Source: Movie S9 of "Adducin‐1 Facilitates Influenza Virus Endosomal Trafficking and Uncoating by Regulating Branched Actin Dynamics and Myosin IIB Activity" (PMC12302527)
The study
The authors use CRISPR/Cas9 to knock out Adducin-1 (ADD1), a protein that caps the fast-growing ends of actin filaments, in cultured pig kidney cells (PK-15). They test what ADD1 does in the actin cytoskeleton and in the entry of influenza A virus.

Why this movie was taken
It is the recording without virus, the counterpart of a separate movie of cells given dye-labelled virus. Cells express GFP-lifeact (green), which labels filamentous actin (F-actin). Top row: wild-type (WT) cells; bottom row: ADD1-KO cells. The white boxes a and b in the left panels are shown enlarged at right. The methods describe imaging on a high-content system at 37 °C, one image every 3 min for about 2.5 h (51 frames). The printed clock (read as h:min:s) runs from 00:00:00 to 02:26:00 in the frames seen. No scale bar is visible in the frames seen.

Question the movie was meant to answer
How does F-actin behave over time in uninfected cells with and without ADD1, and does it differ between the two?

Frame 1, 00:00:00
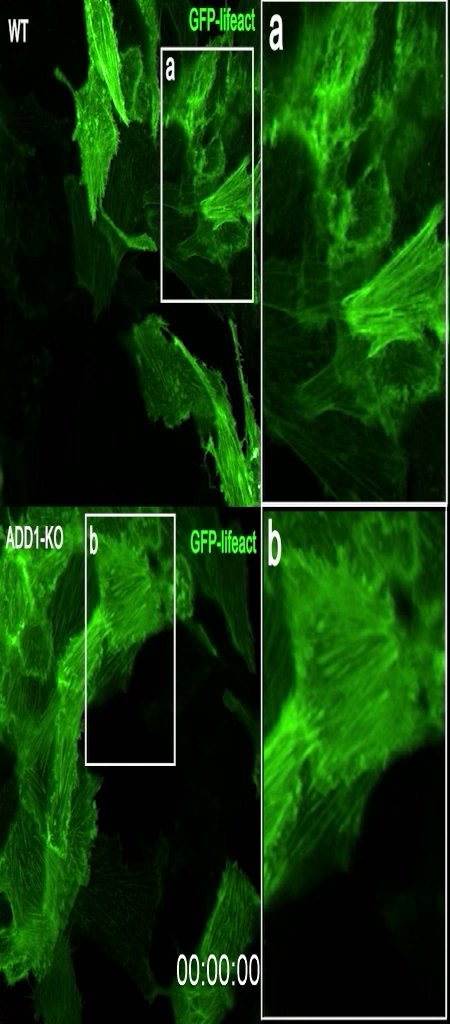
These pig kidney epithelial cells hold their shape, grip the dish and move by continually building and dismantling actin filaments, which they arrange as a thin cortex under the membrane, contractile stress fibres anchored at adhesions, and protrusions at free edges. Filaments grow mainly at their barbed ends. Adducin caps those ends and, as known from other cells, also recruits spectrin to actin beneath the membrane. Losing ADD1 could therefore leave more ends free to elongate or weaken the cortex, though other cappers may compensate. With no virus present, the movie probes how the network behaves on its own.

At the start, both genotypes are attached and carry organised F-actin, reported by GFP-lifeact. In WT box a, one cell has gathered thick, near-parallel bundles that converge toward a corner, probably an adhesion site under tension, while neighbours show mostly a cortical rim or faint, thin fibres. In ADD1-KO box b, a broad, spread cell bordering open space is filled with many fine, aligned fibres, so stress fibres clearly form without ADD1. Lifeact expression differs from cell to cell, so brightness cannot be read as actin amount, and this one frame cannot yet show whether turnover or motility differs.

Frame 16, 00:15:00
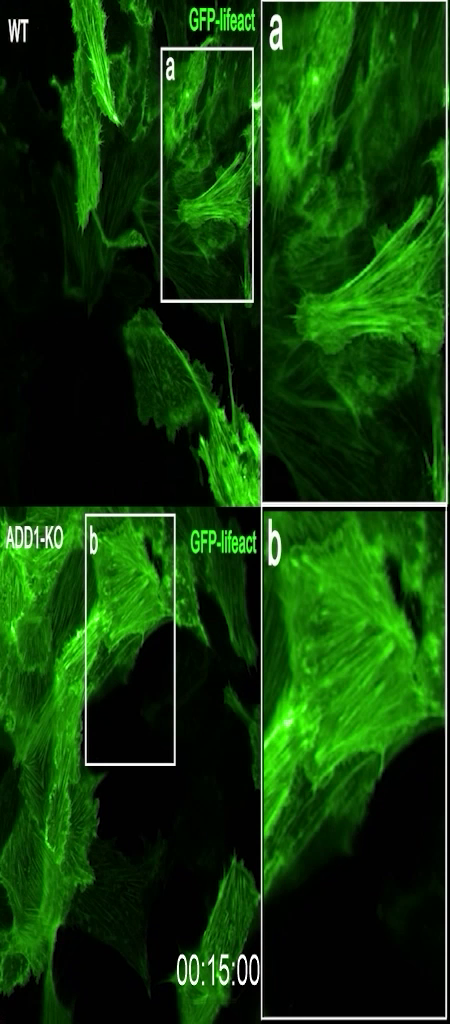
In WT box a, the cell with thick bundles is turning its corner into an advancing front. For the first few minutes the bundles still converge on a narrow tip. Between the images at 00:06 and 00:12 the tip pushes outward past its neighbours, and by 15 min it is a broad, blunt edge with short spikes. The whole WT field slides the same way during these minutes, which makes up about half of the tip's apparent shift; the real gain on its neighbours is roughly a tenth of the box width. Actin assembly at the membrane is probably driving this, with new adhesions anchoring the bundles, which now run as long fibres behind the front. The earlier note's tensioned adhesion corner was therefore not a fixed anchor. Elsewhere in the field, another WT cell narrows slightly and shortens a thin side process, so extension and retraction both occur without virus.

The ADD1-KO cell in box b largely holds its position and aligned fibres while the gap beside its neighbour becomes clearer. Its fibres look sharper in some frames, but this fluctuates with focus. The KO cell looks steadier here, but its crowded setting could explain that as well as ADD1 loss.

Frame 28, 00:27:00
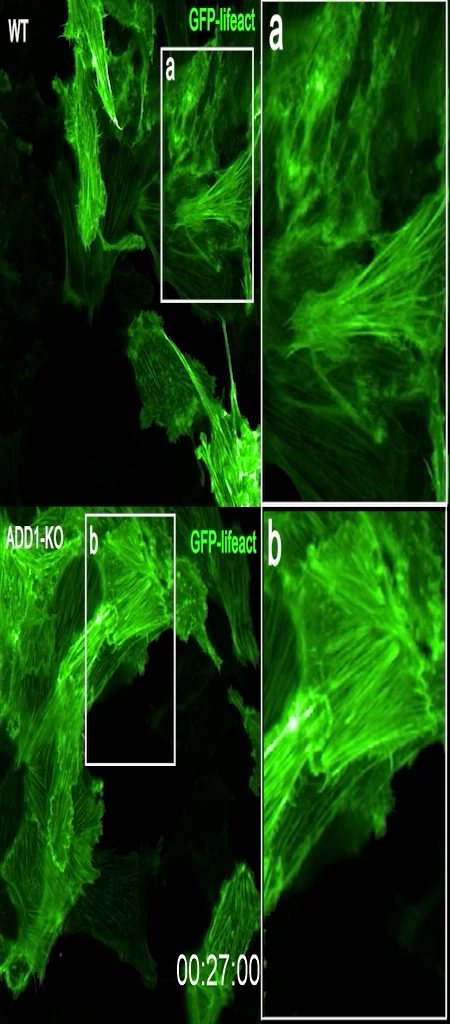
The ADD1-KO cells are remodelling their edges while keeping their internal stress fibres. In box b, the aligned fibres persist, but the slit beside the neighbouring cell narrows and a scalloped, actin-rich border sharpens along this contact. At the free margin, a dimmer, ragged sheet spreads into the open space, filling much of the concave edge. This is probably lamellar protrusion driven by new actin assembly, though an underlying neighbour could be supplying it. By 27 min, a curved actin ridge stands out where two cells meet, perhaps a ruffle or overlapping edge. The earlier impression that KO cells were steadier now looks weaker: protrusion clearly continues without ADD1.

In WT box a, the advancing front gains a little more ground and has nearly stalled by about 21 min. Its bundles fan out into more separate fibres behind a tip that stays broad, with spikes at its margin, suggesting that the cell is spreading its adhesions and tension across the front rather than moving forward. Because focus shifts partway through, sharper fibres cannot be read as added F-actin.

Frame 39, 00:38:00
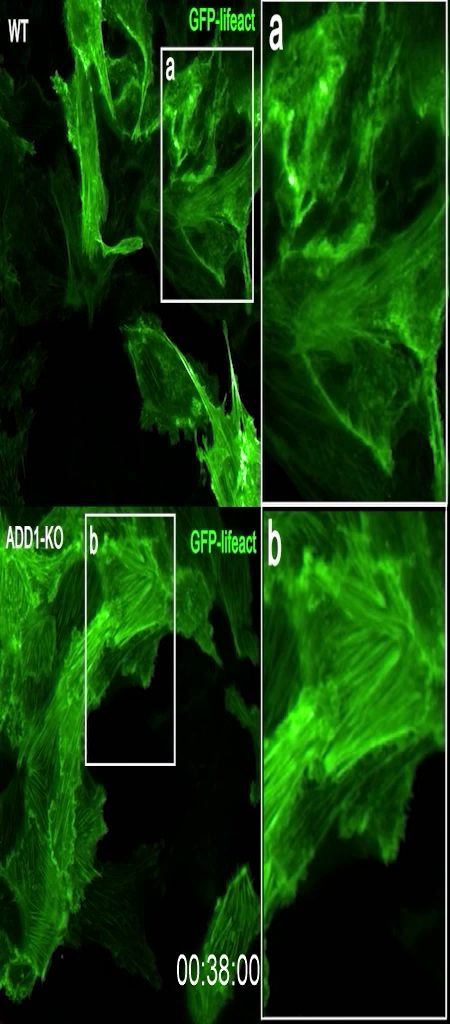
The ADD1-KO cells keep pushing into open space while holding an organised contractile array. In box b, the ragged sheet below the concave margin extends steadily into a broader lobe with a toothed front, which supports the earlier reading of protrusion. Above it, a thick actin band persists along the margin, probably a tensed arc. The aligned fibres now converge more clearly near the contact with the neighbouring cell, suggesting that tension is gathered at an adhesion or junction there. The curved ridge loses its distinct outline, as a ruffle might, although blurring could also hide it.

In WT box a, the fanned bundles stay in place until about 34 min, then fade abruptly by 36 min as cell rims and a tapering process stand out. Because the look changes across the WT field at once, this is probably a shift of focus away from the bundles, not their disassembly. Neither genotype yet shows a clear failure of actin remodelling.

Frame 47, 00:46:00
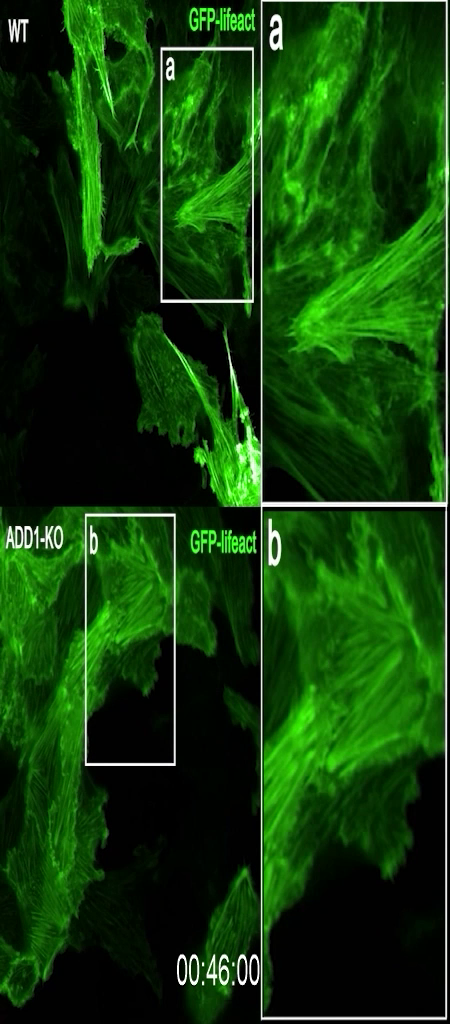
The WT cell in box a has kept its contractile array intact while it was out of view. Its bundles are only faint through about 43 min, then stand out from 44 to 46 min as long, distinct stress fibres converging on a short, spiked tip. Bundles this thick are unlikely to be rebuilt so quickly along their whole length, and fine fibres reappear in neighbouring cells at the same time, so the basal plane has probably come back into focus. This strengthens the earlier focus-shift reading. The tip is narrower than the broad front of 00:32, so the cell has gathered its fibres onto what is probably an adhesive anchor under tension.

The ADD1-KO cell in box b keeps its converging fibres and marginal band, and its toothed lobe goes on advancing into the open space at least as fast as before. At 00:44 a chain of small actin rings stands out over the cell where its fibre array meets the neighbouring bundle, and by 00:46 it has faded. These are probably short-lived ruffles or cup-like folds on the upper surface, though softer focus at 00:46 may hide some of them. The softer fibres do not establish actin loss, because sharpness fluctuates here too.

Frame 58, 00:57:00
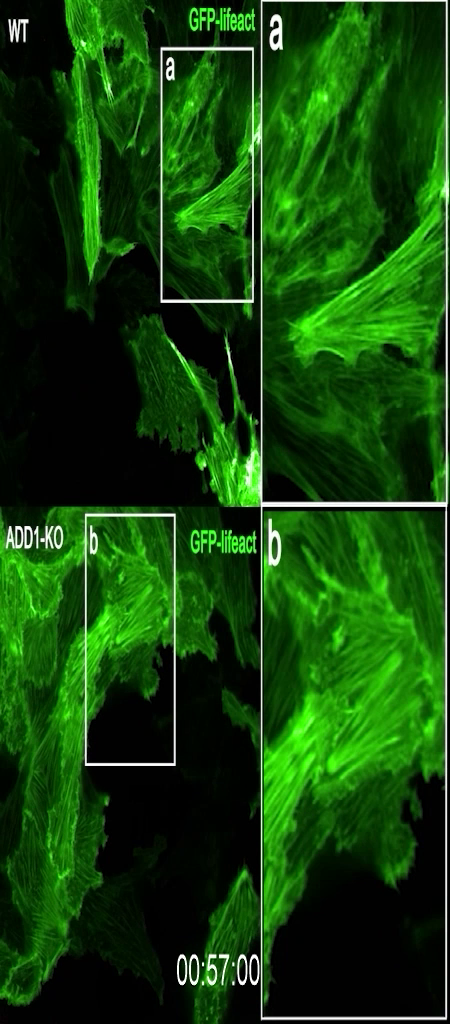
The ADD1-KO cell in box b is remodelling its surface and contacts while its stress fibres stay put. After the brief ring chain at 00:44, ragged, looping actin structures are back by 50 min along the seam where the two fibre arrays meet and near the upper border. They change shape over the next few frames and remain conspicuous at 57 min. They are probably short-lived ruffles or overlapping cell edges driven by local branched assembly. Focus affects their sharpness, but not this change of shape.

The smooth actin line along the neighbouring contact becomes scalloped, which suggests that tension or adhesion is being redistributed there. The marginal band also loses continuity as oblique fibres dominate, so the tensed arc was not a lasting structure. The toothed lobe below becomes rounder at its tip and keeps advancing, somewhat more slowly.

In WT box a, the bundles still converge on the spiked tip. The edge beneath them is drawn into concave scallops, consistent with contractile tension between adhesions. At the far end of the bundles an actin-rich sheet begins to show over the upper margin, perhaps a lamella of this cell or of a neighbour. Surface remodelling is more conspicuous in this KO field, but that may reflect crowding rather than ADD1 loss.

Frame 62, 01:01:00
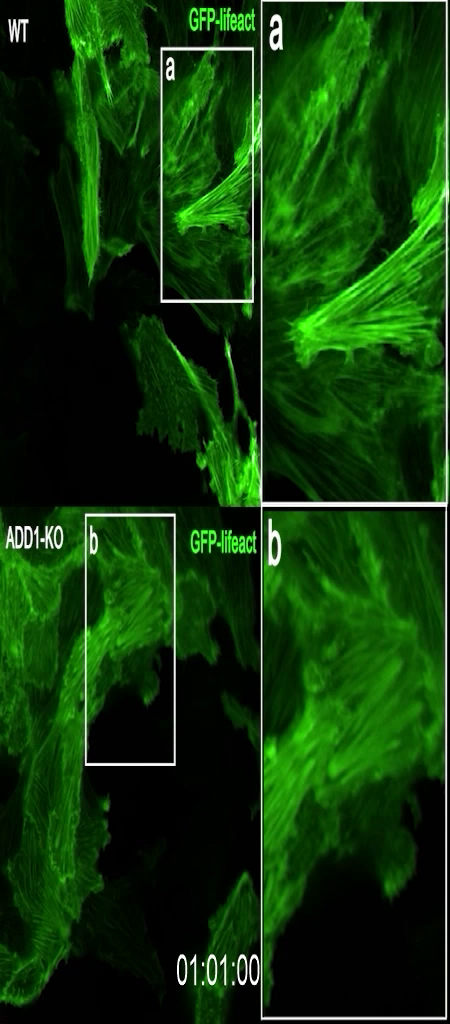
The ADD1-KO cell in box b keeps remodelling its surface actin over a stable contractile array. Along the seam, one small loop becomes a larger, rounded ring by 01:01, while the bright patch just above it shrinks and loses definition. This supports the earlier idea of short-lived ruffles, though a small bleb or an overlapping edge could look similar. The aligned fibres stay in place, and the rounded lobe probably extends a little further, although blur at 01:01 makes its edge uncertain. The whole KO field dims and softens together, so this is a focus or exposure change rather than F-actin loss.

In WT box a, the bundles still converge on the same adhesive tip. The deep scallops beneath them become shallower and short spikes remain, so the cell has probably shifted its edge adhesions or pushed membrane out between them. The scallops were therefore not lasting. At the far end, the actin-rich sheet is brighter and has a sharply outlined, curved edge, as an advancing lamella would. The images are nearly identical until 01:00, consistent with the 3-min sampling, so these changes are not necessarily abrupt. Both genotypes are remodelling locally, without network collapse.

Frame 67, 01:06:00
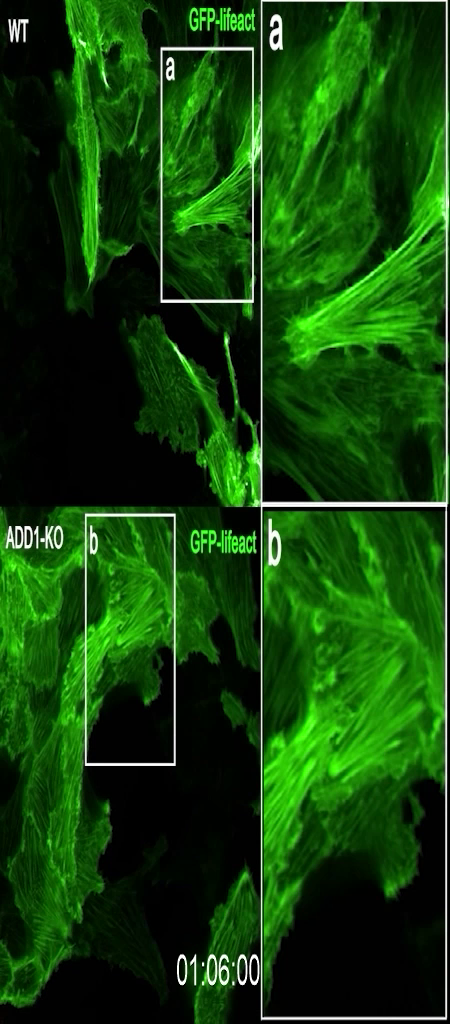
The ADD1-KO cell in box b is turning over its surface actin within minutes, while the stress fibres beneath keep their positions and alignment. The rounded ring on the seam survives to 01:02, but by 01:03 it has broken into an irregular patch, with a peaked loop above it. By 01:06 several small loops line the seam. This rapid reshaping favours ruffles or small cup-like folds, probably built by branched assembly, over a fixed overlapping edge. Sharper focus or exposure at 01:06 may have revealed some loops, and the general brightening is not new F-actin. The fibres' reappearance in place confirms that the earlier dimming was not disassembly. The lobe gains little ground.

In WT box a, the bundles stay anchored at the same spiked tip. Concave scallops are again evident beneath them at 01:03 and shallower by 01:06, so this edge probably fluctuates between adhesions rather than steadily smoothing. Neither genotype shows network collapse.

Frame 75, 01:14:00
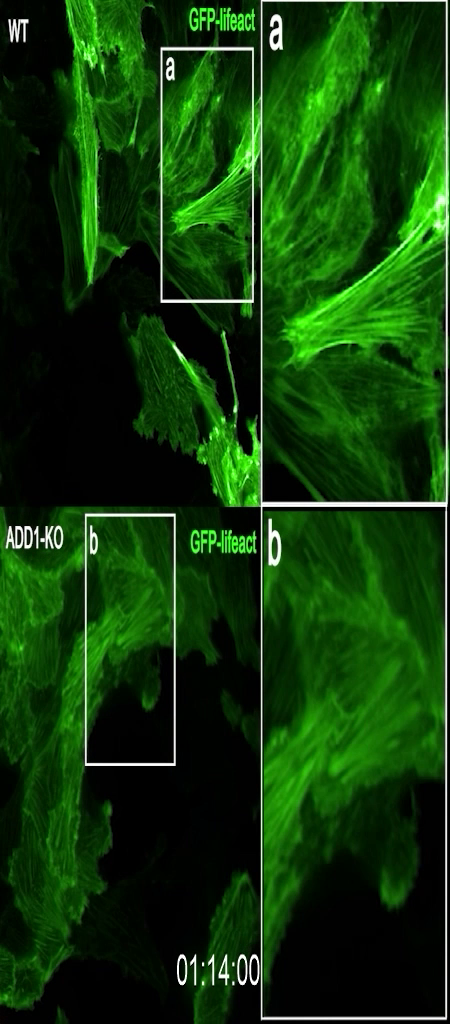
The ADD1-KO cell in box b keeps renewing its surface actin over a persistent stress-fibre array. The loops along the seam hold their form to 01:07, then by 01:09 have broken into smaller irregular patches. By 01:13 a new, conspicuous cluster has appeared higher on the seam. This recurrence strengthens the reading of repeated ruffles or small folds rather than a fixed edge. At the lower margin, a thin actin-rich rim broadens by 01:09 into a small ragged sheet that is larger still by 01:13, and the neighbouring lobe lengthens again behind a bright tip, so protrusion is active at two sites, probably through branched assembly. At 01:14 the whole KO field dims and blurs, which argues for a focus or exposure change; the fibres are still discernible in place.

In WT box a, the bundles stay anchored at the same tip, while the actin-rich sheet at their far end spreads along the upper margin and nearly doubles its bright area by 01:12 to 01:14. Its smooth, curved edge suggests a lamella of this cell or of a neighbour beyond the box rather than contraction of the bundles, though the bright patches within it could include ruffles. Faint fibres now appear across part of the gap below, either from a spreading neighbour or from a focus change.

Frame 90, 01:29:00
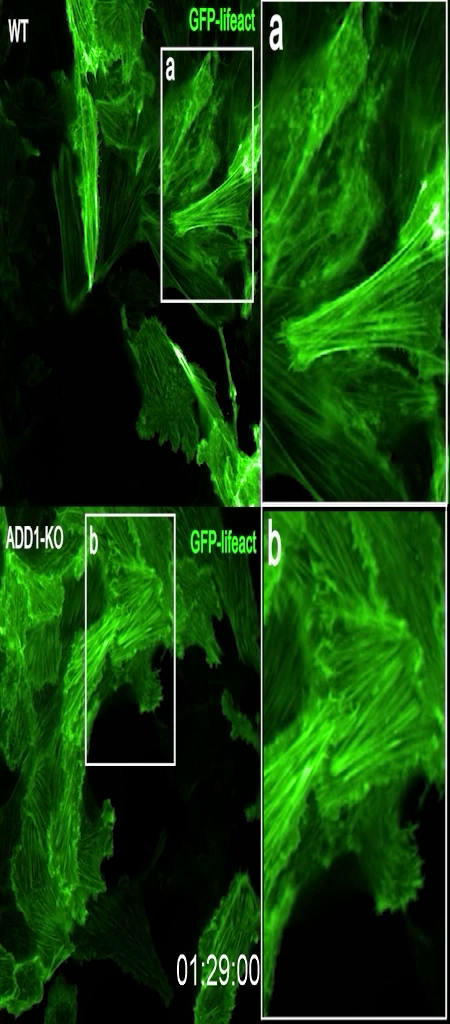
The ADD1-KO cell in box b changes how it protrudes into open space while its stress fibres keep their arrangement. The lobe lengthens until about 01:18 and then stops. From about 01:22 it develops teeth and becomes a wider, ragged front by 01:29, so growth has shifted from its tip to its sides. New actin assembly between scattered adhesions would explain this. Along the seam, a bright cluster at 01:22 breaks up by 01:24, other loops form higher up by 01:26, and a chain of them lines the seam by 01:29. This supports repeated ruffling at a persistent site. The fibres return in place as the field sharpens and brightens, so this is not new F-actin.

In WT box a, the bundles stay anchored, but their tip becomes blunter by 01:29, probably as adhesions spread along it. The bright sheet at the opposite end persists with little further spread, making a brief ruffle less likely. Both genotypes combine stable bundles with mobile edges.

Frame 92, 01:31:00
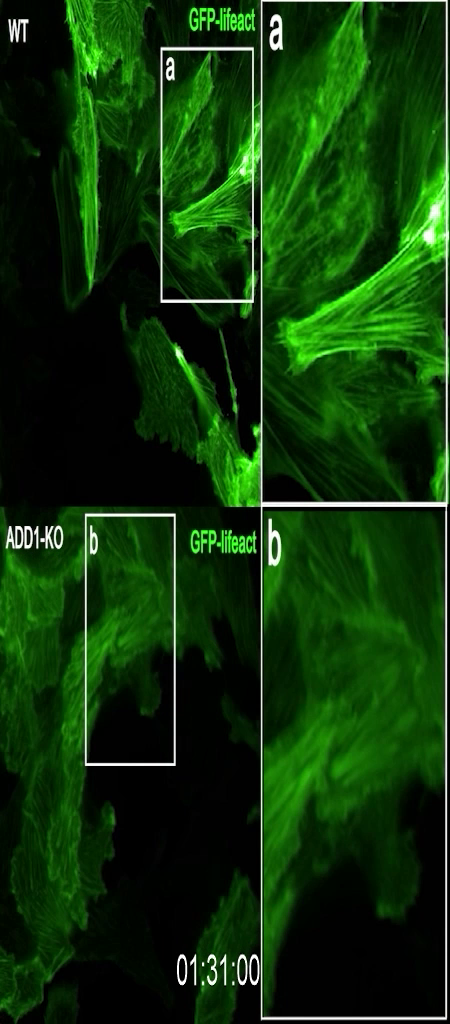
The ADD1-KO cells show no clear actin remodelling over this interval. In box b, the whole field dims and blurs at 01:31, but the aligned stress fibres can still be traced in their earlier positions, and the lobe keeps its place and overall outline. Real disassembly would be unlikely to affect every cell equally, so this is probably another focus or exposure change. The loops along the seam and the lobe's teeth can no longer be resolved, so whether the ruffles collapsed or the front smoothed cannot be judged.

In WT box a, the bundles remain anchored at the same blunt, spiked tip, and individual fibres stand out more clearly. The actin patches at their opposite end look brighter and more compact, which could reflect local contraction or continued accumulation. Neighbouring WT cells change in texture and dim at the same time, however, so a small focal shift could contribute. The persistence of both arrays supports stable contractile anchoring with or without ADD1.

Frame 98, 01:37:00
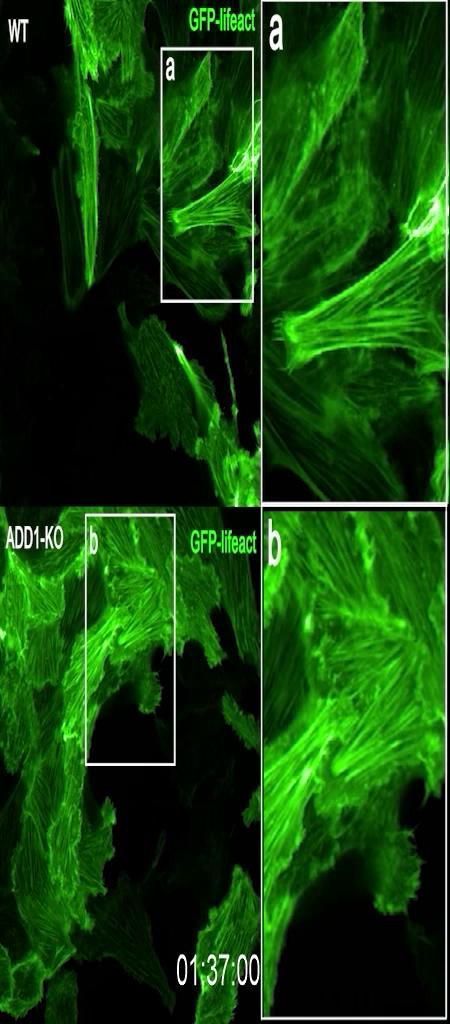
The contractile arrays in both genotypes have outlasted another spell of poor visibility, so stress fibres persist with or without ADD1. In WT box a, the bundles fade at 01:35 to 01:36 while a mottled surface on the cell above and curved rims below stand out, then return by 01:37 at the same spiked tip. Such a rapid, in-place return fits focus moving to a higher plane and back, not disassembly. The compact patches at the bundles' opposite end now form a bright, open outline, perhaps a ruffle or folded edge, so the idea of steady contractile accumulation looks weaker.

In ADD1-KO box b, the fibres sharpen in place as the field brightens, which is not new F-actin. The lobe has kept its toothed front with little advance. Along the seam, a peaked loop at 01:35 has given way to a chain of irregular patches by 01:37, consistent with continued ruffling, although sharper focus probably reveals some of them.

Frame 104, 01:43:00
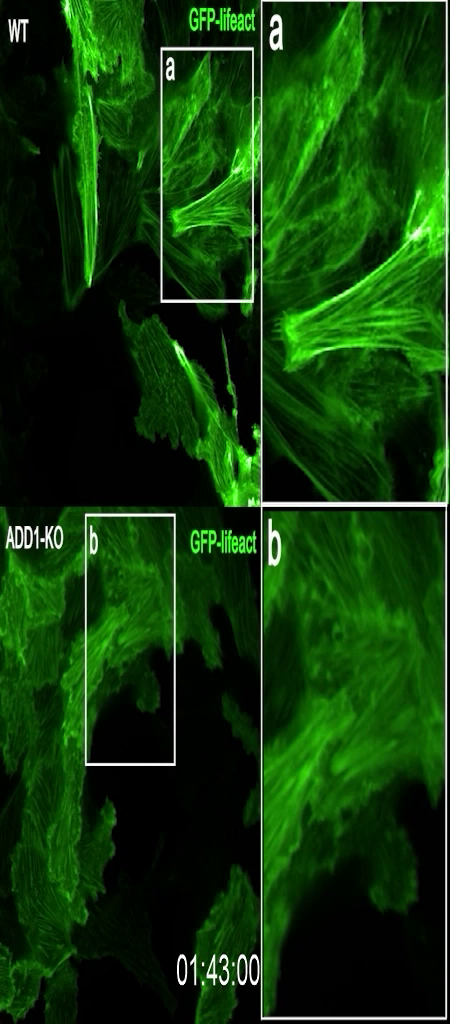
The WT cell in box a keeps its bundles anchored at the same blunt tip while the bright actin outline at their far end is reshaped. The open loop seen at 01:37 is narrower by 01:40, and by 01:43 one side of it stands out as a short, straight, intense edge rising from a bright base. Because the bundles stay sharp, focus alone is an unlikely cause. The structure has been reorganised rather than lost, which favours a persistent ruffle or folded edge of the actin-rich sheet over either a brief ruffle or contraction of the bundles. Fine fibres in the neighbour below look more distinct by 01:43, but a small focal change could reveal them.

In ADD1-KO box b, the bright patch high on the seam fades by 01:40 as a small loop appears above it and a ragged-edged patch spreads over the fibres lower down, probably more ruffling fed by branched assembly. At 01:43 the whole field dims and blurs again, with fibres and lobe still traceable in place, so this is not evidence of F-actin loss. Surface actin turns over above stable bundles in both genotypes.

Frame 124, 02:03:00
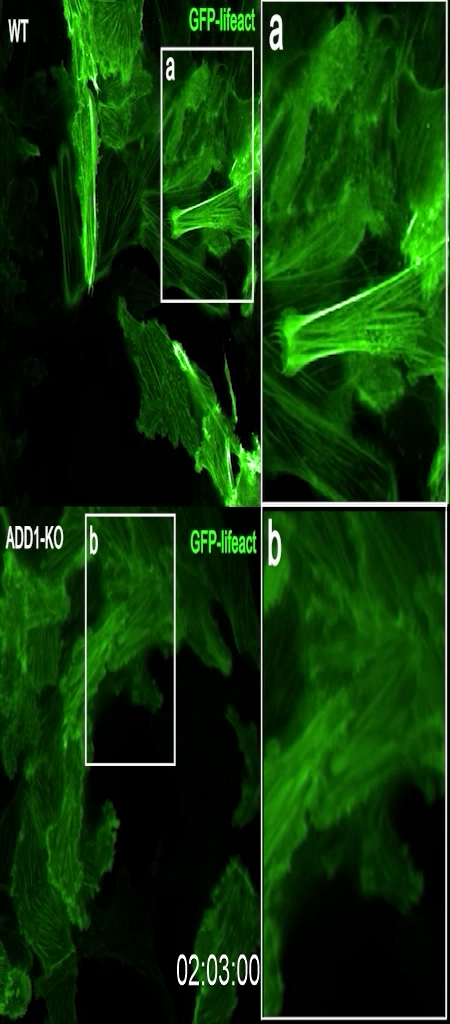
The WT cells in box a are retracting around an array that keeps its own anchor. The bundles hold the spiked tip throughout. At about 02:00 the far end of the upper marginal bundle swings inward and the bundle becomes straighter and brighter, probably because an outer attachment shifted and left it under more load. From about 01:52 a mottled patch lies over the mid-bundle fibres. Similar mottling flashed up here when focus moved at 01:20 and 01:35, so it is probably actin on the cell's upper surface, or an overlapping cell, rather than a break in the fibres.

The small neighbour beneath sharpens into a polygon by 01:54 and then draws in to a rounded patch as dark gaps open around it, including one along the array's lower edge. Above the array, another neighbour pulls back from about 01:58, leaving a ragged edge and a thin tongue behind. Retraction of two neighbours suggests that local cell contacts are being rearranged.

In ADD1-KO box b, the fibres fade and return in place by 01:56 before dimming again with the whole field, so F-actin loss is unlikely. The lobe becomes more angular and toothed with little net advance. Remodelling is more conspicuous in WT here, which weakens any impression that KO cells are more active.

